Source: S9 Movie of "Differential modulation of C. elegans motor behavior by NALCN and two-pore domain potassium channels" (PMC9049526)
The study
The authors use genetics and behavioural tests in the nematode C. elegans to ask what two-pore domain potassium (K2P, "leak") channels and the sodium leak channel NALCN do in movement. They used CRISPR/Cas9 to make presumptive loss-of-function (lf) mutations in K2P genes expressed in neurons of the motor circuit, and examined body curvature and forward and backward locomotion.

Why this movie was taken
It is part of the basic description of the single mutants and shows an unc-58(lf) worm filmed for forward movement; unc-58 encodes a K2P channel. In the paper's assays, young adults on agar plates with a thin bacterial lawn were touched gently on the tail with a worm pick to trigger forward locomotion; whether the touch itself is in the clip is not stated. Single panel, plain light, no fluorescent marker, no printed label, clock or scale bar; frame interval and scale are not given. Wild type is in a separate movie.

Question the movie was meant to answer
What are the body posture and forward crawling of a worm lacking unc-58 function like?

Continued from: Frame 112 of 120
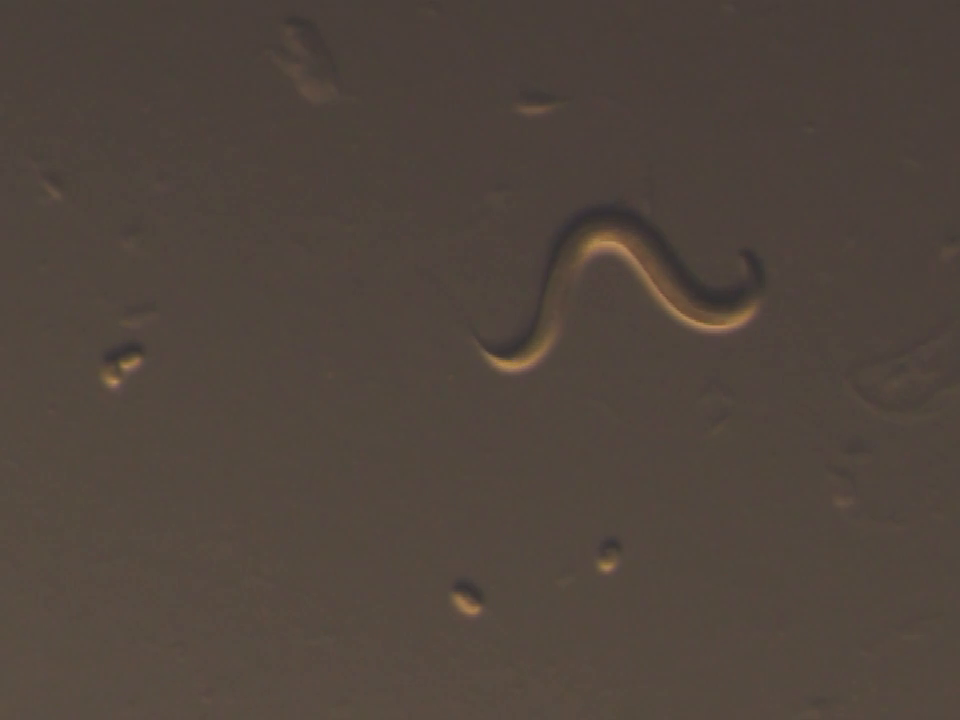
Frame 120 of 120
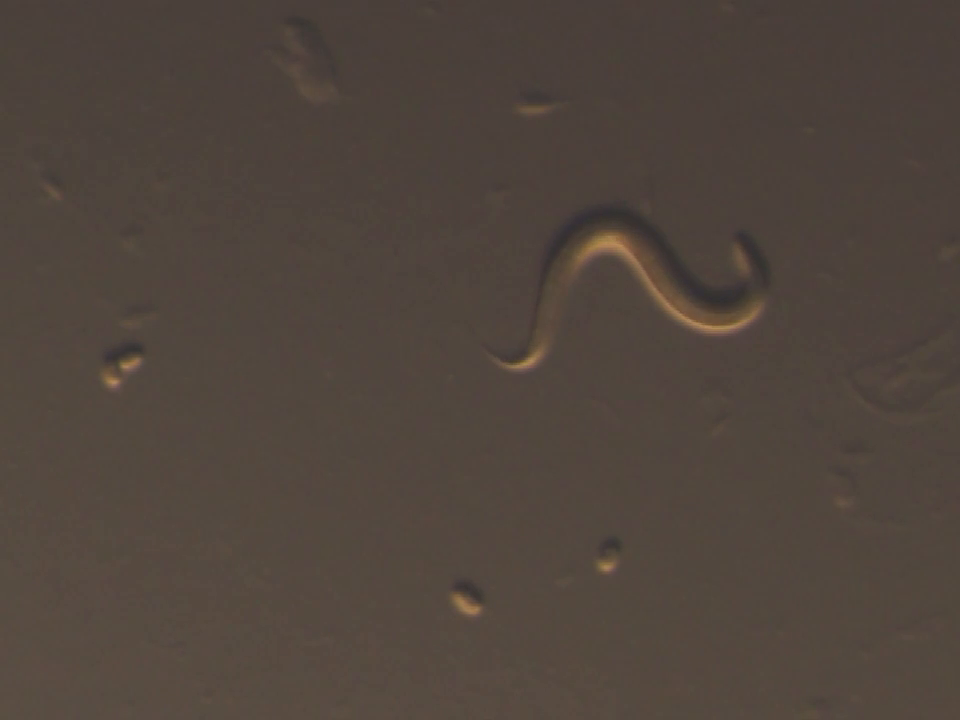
The worm continues the same forward wave until frame 116. Muscle on the inner side of the head keeps shortening, so the tip reaches further and tilts more toward the body. The mid-body bend stays fixed on the agar as the tail slides along the posterior hook and shortens it. The advance is only about a twentieth of a body length, but over four frames that is close to the recent pace.

Nothing changes after frame 116, and the last picture is probably just held. Head and tail stop together mid-hook, and other clips of this set, including wild type, end with a similar hold, so I do not read the stop as a pause or as an UNC-58 defect. The movie shows no real stop, reversal or loss of posture.

Overall, this worm shows smooth, regular, propagating bends without UNC-58 function; their depth and speed must be judged against wild type.

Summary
Head motor neurons probably set each bend, and B-type neurons under AVB drive probably pass it backward while dorsal and ventral muscle alternate. Bends pressing against the agar become forward thrust. No neurons are labelled, so these cell roles come from other work, which also shows that ventral cord circuits can generate rhythms of their own [PMC5780042].

The unc-58(lf) worm begins in a smooth S-shape and crawls forward from frame 9 to frame 116. Its head switches bending side near frame 11, in the low thirties, then around frames 53-54, 75-77 and 95-97, giving half-cycles of about 20-23 frames. Each new bend stays nearly fixed on the agar while the body slides through it, as at frames 67-91 and 91-116, keeps its depth along most of the body, and finally leaves at the tail. Deep head hooks to one side recur at frames 25, 67 and 112. The worm travels about 1.7 body lengths along its curved track, slowing by roughly a fifth toward the end, and never reverses. The stillness before frame 9 and after frame 116 is probably held pictures, since other clips of the set also begin and end this way.

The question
The movie answers this partly. It clearly shows that this worm can hold a smooth, alternating posture and crawl forward with regular bends travelling from head to tail. Frames 37, 67, 91 and 116 show about one wavelength or slightly more along the body and repeated opposite phases. There is no coiling, limpness or stalling during the run.

The bends are deep: each turns the body axis by about 130-165 degrees, against roughly 75-95 degrees for most bends in the paper's wild-type forward clip. Head switches there are also about 21 frames apart, so the cadence looks similar if the clips share a frame rate. But this is one worm of each genotype, and the wild type crawls on a heavily tracked lawn, so the deeper bends cannot yet be assigned to loss of UNC-58. Absolute speed needs a scale and frame interval. Backward movement is not shown, and the response to touch cannot be assessed because no pick is visible.

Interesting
Head and tail hook to the same side in frames 67, 112 and 116, while the head switches at near-even intervals. Head rhythm and body wave may therefore stay locked without UNC-58. I am fairly confident of the pattern in this worm, less so of the mechanism: relay from the head and coupled oscillators along the cord would look alike. Curvature maps across many mutant and wild-type worms, with AVB or B-type neurons inhibited, would test it.

The head tip is still hooked at frames 25, 67 and 112, whereas at a similar phase to the other side (frame 91) it has begun to straighten. Once in the body, however, bends to that other side are at least as deep, so a stronger drive to one side is unlikely; unequal timing of head unbending or steering would fit better. My confidence is low. Dorsal and ventral sides should be identified from the vulva and head curvature compared with wild type.

Bend crests stay within a few percent of a body length on the agar while most of the body slides through, suggesting efficient thrust and coordinated posterior muscle. I am fairly sure slip is low, but the agar surface may be responsible. Measuring slip on surfaces of different wetness would separate these.

